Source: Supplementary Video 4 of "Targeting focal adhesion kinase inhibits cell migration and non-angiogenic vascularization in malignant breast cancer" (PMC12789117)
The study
The authors use defactinib, an oral selective FAK inhibitor, on two malignant human breast cancer cell lines, JIMT-1 (HER2-positive, trastuzumab-resistant) and MDA-MB-231 (triple-negative). They examine cell shape, migration and the tube formation assay, in which cells seeded on Matrigel are scored for vessel-like networks (counted as meshes), and also test the drug in mouse tumours.

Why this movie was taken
It is the drug-treated MDA-MB-231 film of a set of four; the others are MDA-MB-231 with DMSO and JIMT-1 with DMSO or 5 µM defactinib. Cells were seeded in Matrigel-coated 24-well plates in complete EBM-2 medium with 10 µM defactinib, at 37 °C and 5% CO2. Single-panel phase contrast, no fluorescent marker; the cells appear as bright objects on a grey background. 144 frames; the methods give the interval as "2 min and 30-s", for up to 24 h after seeding. The exact span of this file is not stated, and the frames shown have no clock or scale bar.

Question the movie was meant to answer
How do MDA-MB-231 cells on Matrigel move and arrange themselves over time in the presence of defactinib?

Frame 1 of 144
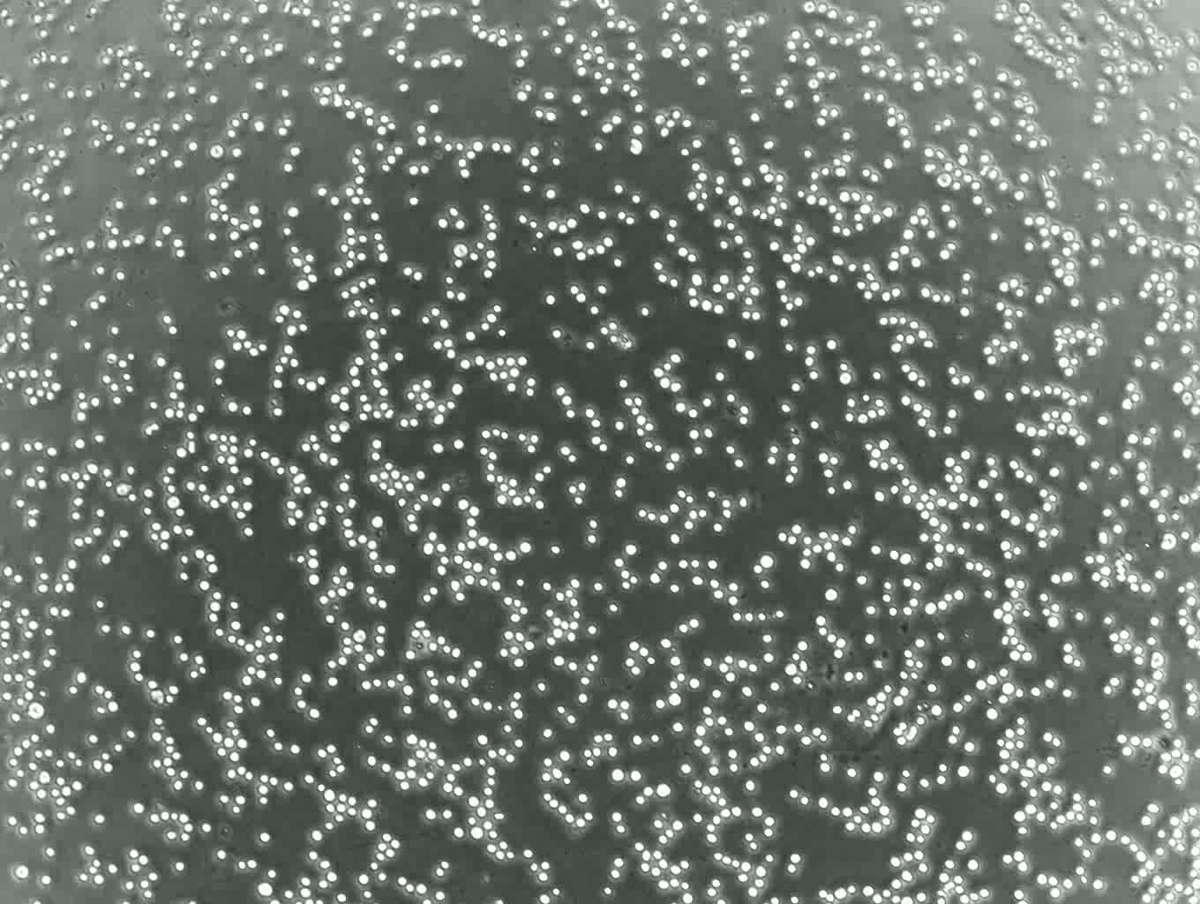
MDA-MB-231 cells, a mesenchymal-like, highly migratory triple-negative line, have been placed on Matrigel, a soft gel rich in laminin and collagen IV. In such cells, integrins normally bind these ligands and cluster, recruiting FAK. FAK autophosphorylates at Y397, docks Src and signals through paxillin, p130Cas and Rho-family GTPases, so that adhesions turn over while actomyosin pulls. On a compliant gel, spreading, migration and traction between neighbours can draw scattered cells into cords enclosing open meshes, the vessel-like pattern this assay scores. Defactinib blocks the kinase activity of FAK and of its close relative Pyk2 (PMC4649458) but leaves integrin binding and FAK's scaffold role potentially available, so the film asks how much movement and self-organisation persists without that signal.

At this point the cells are still essentially unspread: nearly all are compact, round and strongly refractile in phase contrast, with no clear lamellae or elongated bodies, as expected soon after seeding. Many already touch in short chains, arcs and small clumps, separated by bare gel. These groupings probably reflect settling and chance contact rather than active assembly, since the cells in them are as round as the isolated ones. Roundness cannot yet be credited to the drug: the DMSO cells of the companion film start just as round and at about the same density.

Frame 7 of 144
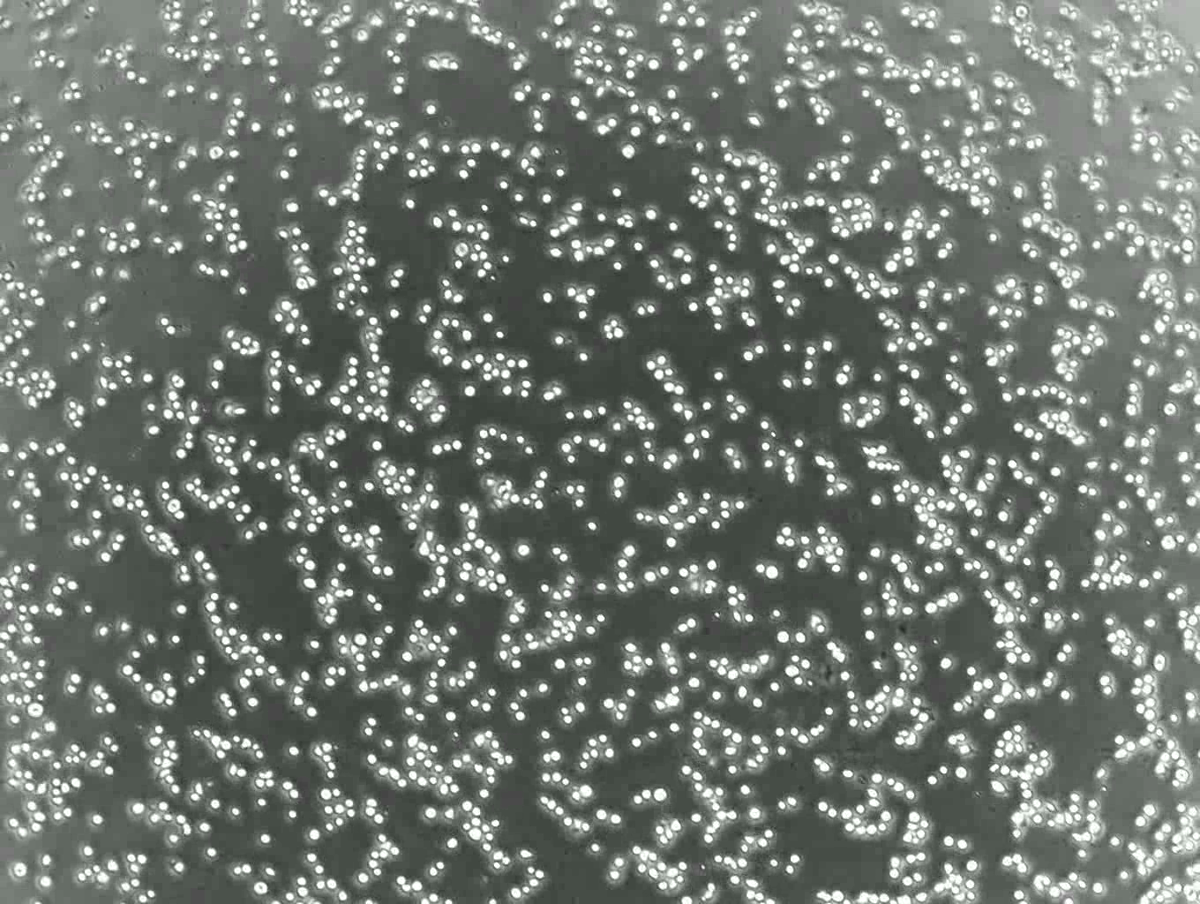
The cells are drawing together locally while hardly spreading. Across the field, loosely spaced neighbours have closed up into tighter chains and clumps, and some bare patches of gel between them look cleaner, notably beside the dense clusters on the right. Most of the regrouping comes in the first few frames, and later ones mainly tighten the same groups. Most cells stay round and refractile. A few look slightly oval or less bright, which may be early attachment, but no long protrusions or elongated bodies are resolved.

Neighbours shift by short distances in different directors of travel, typically about a third of a cell diameter, so bulk drift does not explain it. Weak integrin grip with cortical actomyosin contraction could pull cells together through the soft gel, and rounded, low-adhesion motility needs less FAK signalling than mesenchymal crawling. Passive settling or rolling into dips in the gel could also contribute, especially early. MDA-MB-231 cells lack E-cadherin, so the contacts probably rely on other adhesion molecules or shared matrix. The chains do not form a connected mesh. In the DMSO film, cells at the same frame have already flattened into broad, less refractile sheets, so failure to spread is the first difference seen with the drug.

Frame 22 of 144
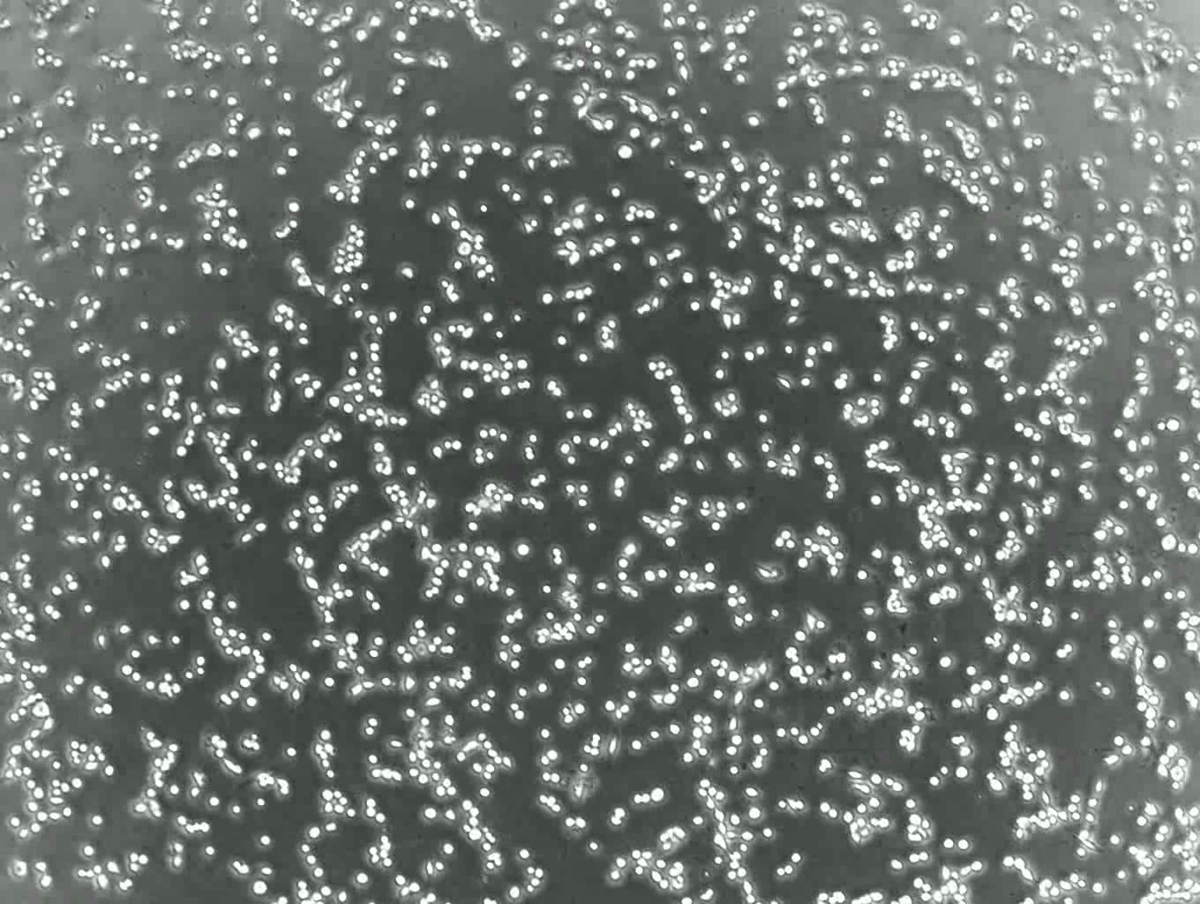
A minority of the cells are now gripping the gel and polarising, while most stay round and refractile. Spindle-shaped, less refractile cells appear within and beside clumps, most clearly toward the lower part of the field, and in the lower centre one large round cell, touching a neighbour, flattens into a broad patch from about frames 12 to 17. Full FAK kinase activity is therefore probably not needed for every cell to start spreading: incomplete inhibition, FAK's scaffold role or integrin–talin–actin links could suffice. Pyk2 is a less likely substitute, because defactinib inhibits it too (PMC4649458). The mixed response may also reflect uneven attachment times or local gel.

The groups are gradually remodelled rather than steadily joined. One column of cells in the upper left packs into a compact island, leaving a gap to the chain below, and the long diagonal chain on the left breaks into shorter pieces. Contraction within groups probably exceeds the strength of the links between them, so islands form and no closed mesh network emerges. This is not just the normal early stage of the assay: in the DMSO film at this frame most cells are flattened or elongated, about twice the share of separate cells are elongated (a third against a sixth), and most are already joined in large sheets and strands.

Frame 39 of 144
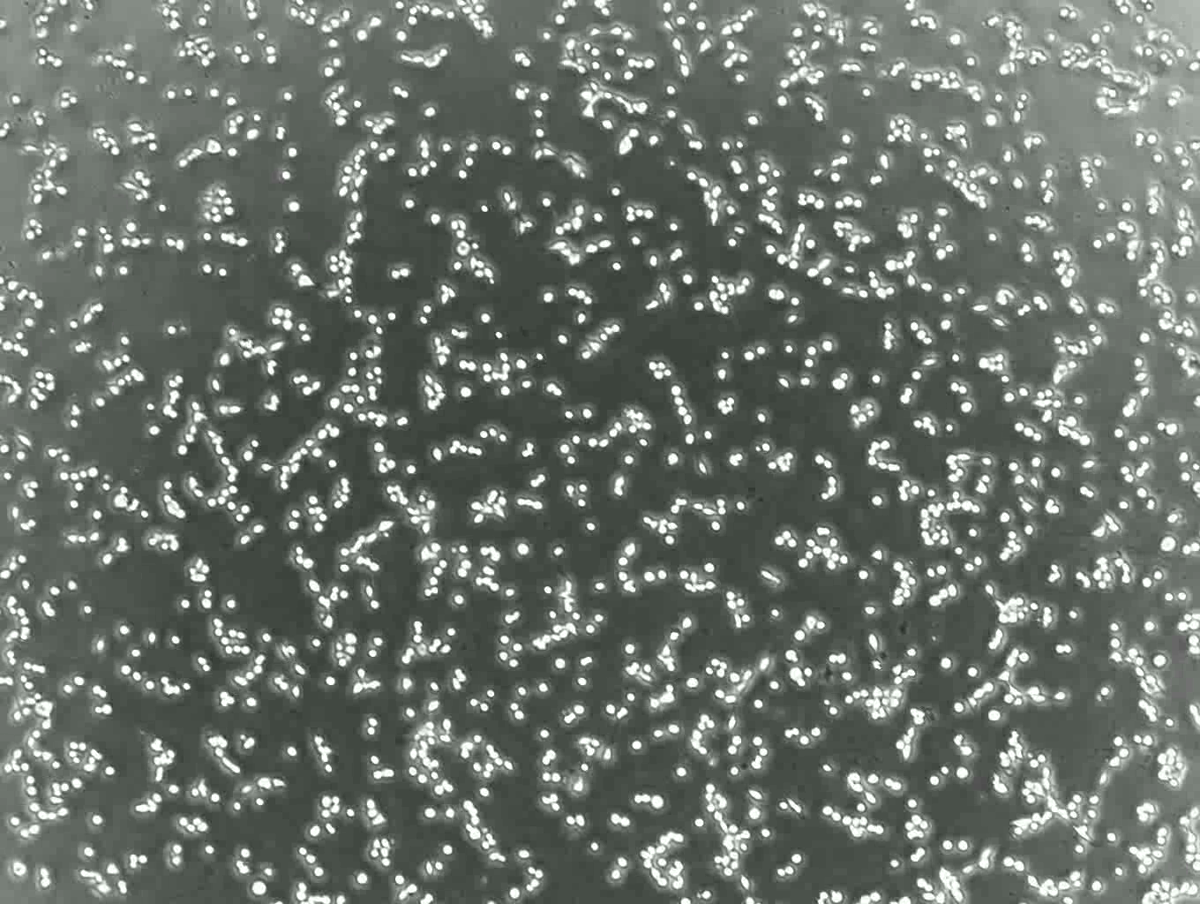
The spreading minority now seems to be doing most of the rearranging, while most cells stay round and refractile and move little. On the lower right, a loose row gathers into a small branched cord, and by frames 36 to 39 elongated cells reach from it toward the cluster above. Nearby, an extended clump packs into a tighter knot. Polarised cells probably protrude, grip the gel or a neighbour and then shorten by actomyosin contraction, dragging rounder cells along; matrix pulled into alignment could guide them too, but phase contrast does not resolve its fibres.

These links are reversible. The upper-left island I described as compacting has loosened back into a column, narrowing its gap, and the flattened patch in the lower centre is no longer distinct, so its spreading was not sustained. Adhesions that form but mature poorly under FAK inhibition would fit, as would ordinary exploratory movement. Short cords form, but still no closed mesh network.

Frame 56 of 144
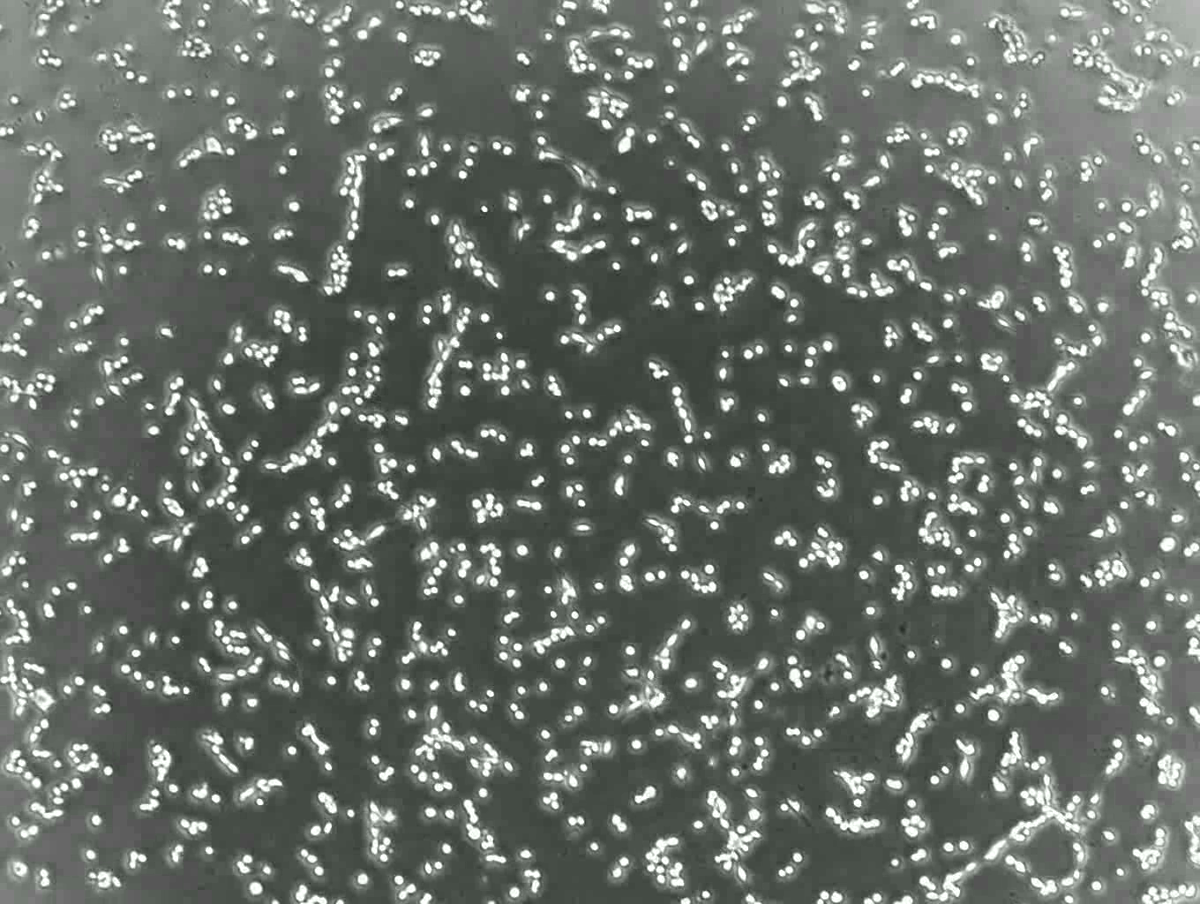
The MDA-MB-231 cells are now turning some loose chains into more continuous cords, so collective traction is working locally despite defactinib. At the lower right, the branched cord lengthens into a thick strand, and between about frames 45 and 50 one of its arms meets a separate curved chain below it. Together they ring a patch of bare gel four to five cell diameters across, with gaps smaller than a cell: the film's first mesh-like unit. Left of centre, a small clump and the cells above it align into a straight cord, mostly between frames 42 and 50, while the diagonal chain below slims into a continuous curve. Nearby, a spindle-shaped cell stretches a thin process toward a neighbouring cluster.

Elongated cells probably pull along shared axes, and tension may align matrix that guides the next cells. The upper-left column tightens and its gap below reopens, again suggesting that pulling within a group outcompetes its links to others. Most cells elsewhere remain round and nearly stationary, so recruitment is patchy. The DMSO film, seeded at a similar density, already shows about twenty meshes in a broadly connected network at this frame, so under the drug the shortfall lies in how few cells join.

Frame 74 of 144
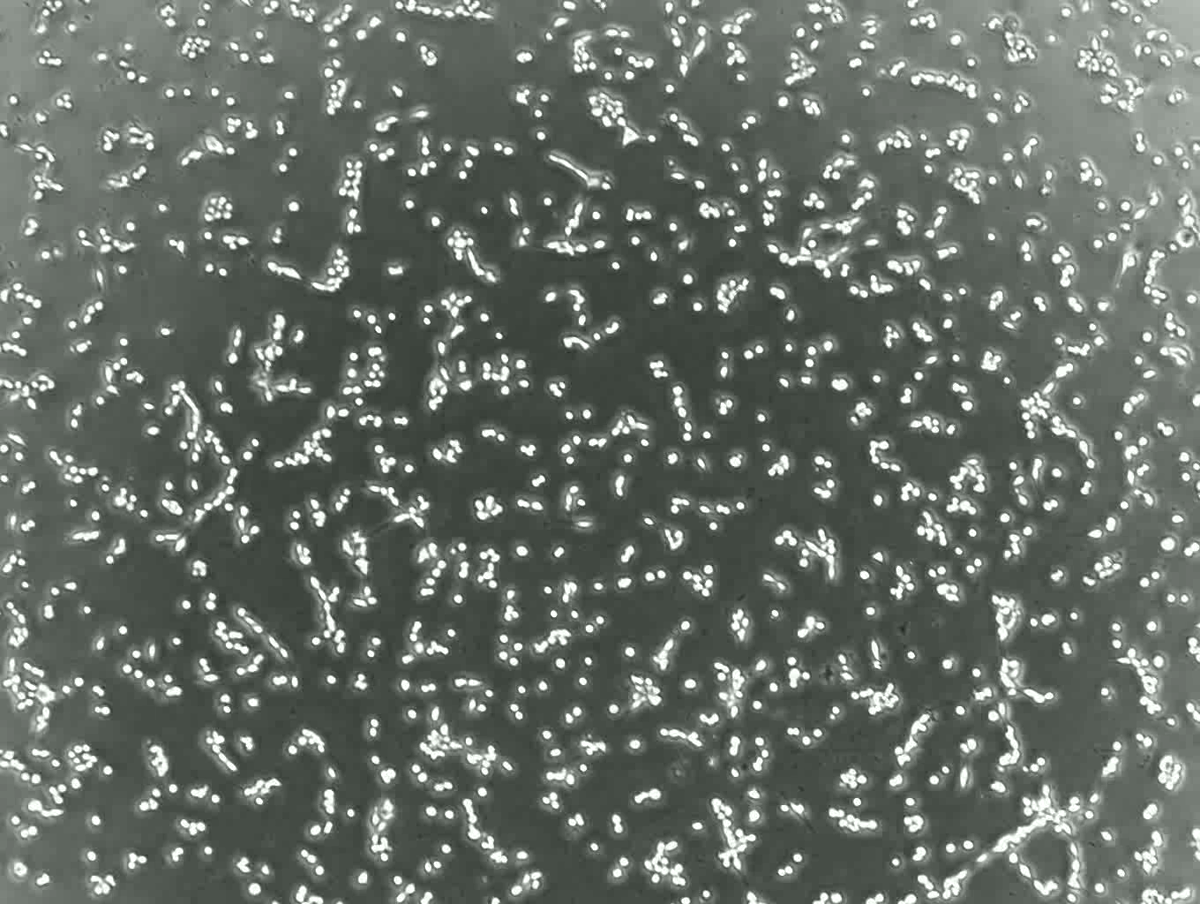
The MDA-MB-231 cells are still building cords, but many do not last, so the network turns over more than it spreads. Left of centre, the straight cord loosens, with cells collecting at its ends and thinning out in the middle, and the diagonal curve breaks as its lower half bunches into a clump. In the upper left the column also splits, its lower cells drawing into a hook with a neighbouring spindle. Weak anchorage to the gel or between cells would let contraction pull such strands apart, though ordinary remodelling could too.

Other links strengthen. At the left, scattered cells join a bent chain to make one continuous arc, and at the lower right stacked clusters line up toward the branched cord, whose junction thickens. The ring of cells beside that junction stays nearly closed to about frame 69, then a gap of about one cell opens on its far side as its cells bunch to either side, so tension is already parting the only mesh-like unit.

The spindle cell draws back into its group while a fine thread to the neighbouring cluster lengthens and fades, probably a stretched process or retraction fibre, or strained matrix. Most other cells remain round and nearly stationary.

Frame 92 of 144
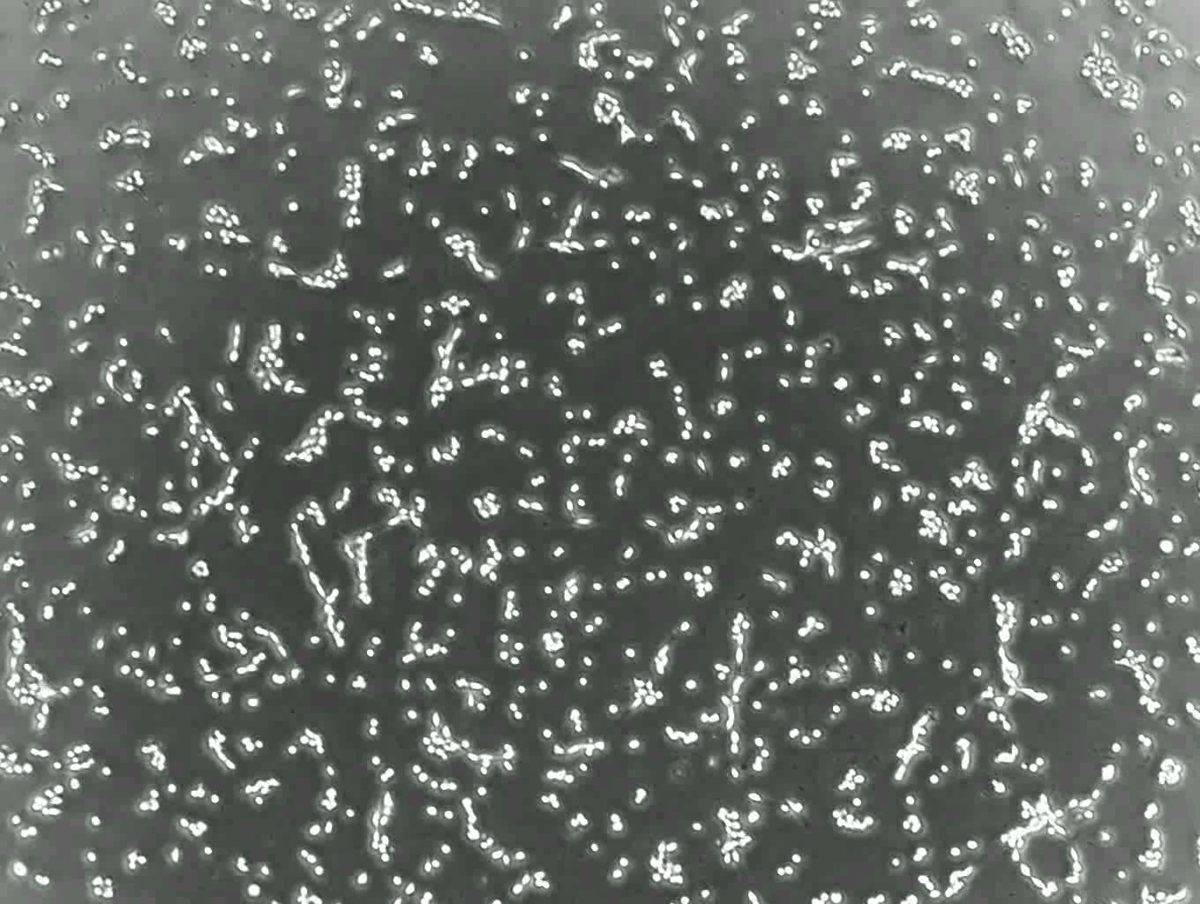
The MDA-MB-231 cells can still assemble cords quickly under defactinib, but contraction keeps separating these cords from their surroundings. In the lower centre, a loose clump and the cells above and below it extend into a straight, beaded cord, mostly between frames 77 and 90. Such rapid alignment suggests that polarised cells pull along one axis, possibly guided by strained matrix. Left of centre, the straight cord that had loosened tightens again over a shorter length, and farther down the chain beside the threaded group becomes a slender, continuous strand.

At the lower right, the ring of cells shrinks and rounds up but does not close: its enclosed patch gets smaller while its widest gap grows to about one and a half cells. The branched cord's long outer arm meanwhile shortens and breaks into isolated cells, and the stack above fuses while its link to the ring thins. Shared contraction probably draws the ring inward and parts its weakest contacts at the same time. With most cells still round, these remain islands rather than a connected network.

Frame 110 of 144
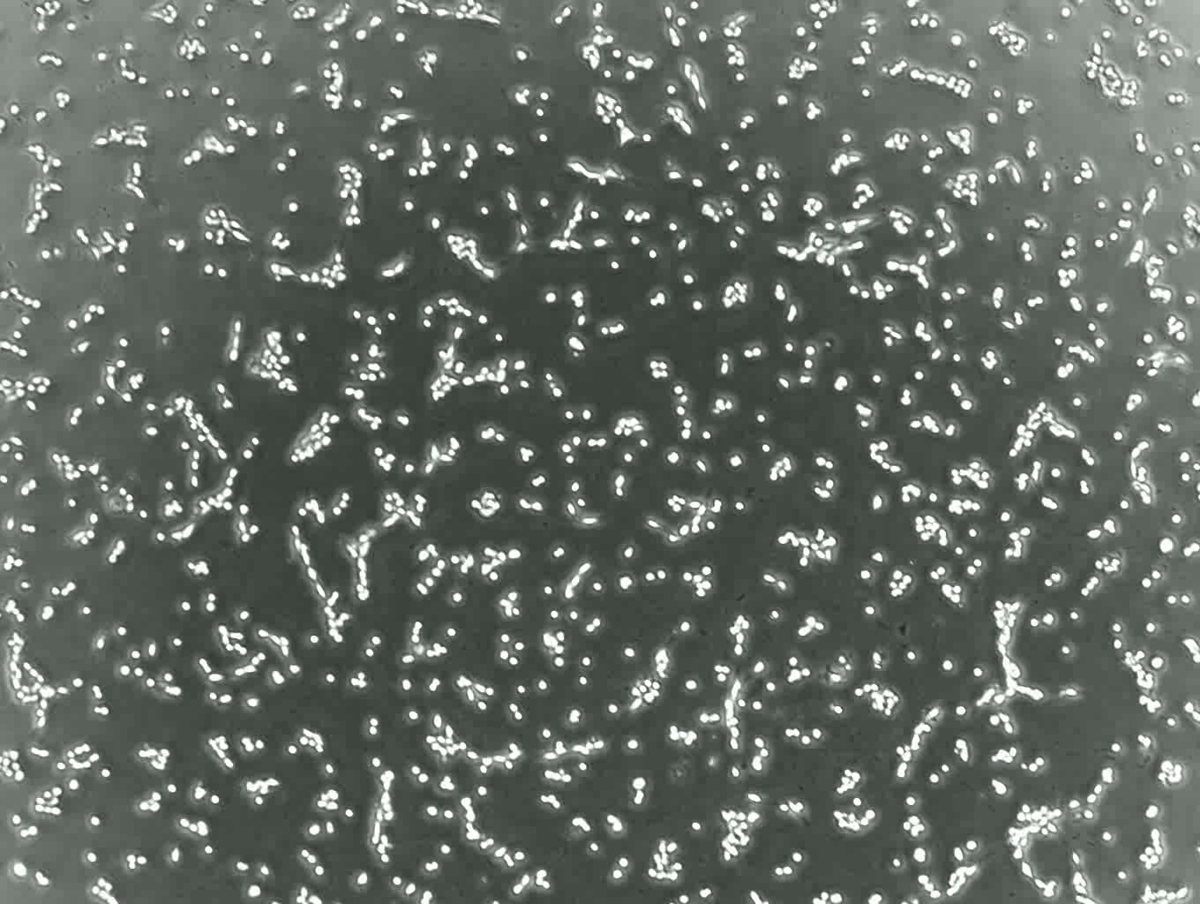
The MDA-MB-231 cells keep generating tension between neighbours, but their one mesh-like ring has now come apart. At the lower right, its gaps widen to more than two cell diameters by about frame 105: the right-hand side lets go of the junction and its cells draw away toward the edge of the field, while the left-hand side stays attached as an open hook. The lower-centre cord is also coming apart, with its top cells pulling away while the middle bunches. Contraction without firm anchorage would explain both, though normal remodelling could too.

Elsewhere, cells form new links. Left of centre, cells move onto the line of the earlier thread and join the short strand to the cluster above it as a bent cord, although this bridge is still thin, while the long slender strand beside it gathers at its lower end. On the right, an elongated cell draws closer to the stacked cord's sharpened, branched junction, possibly guided by strained matrix. Nearby clumps compact. Most cells remain round and nearly stationary, so links are gained and lost locally without a connected network emerging.

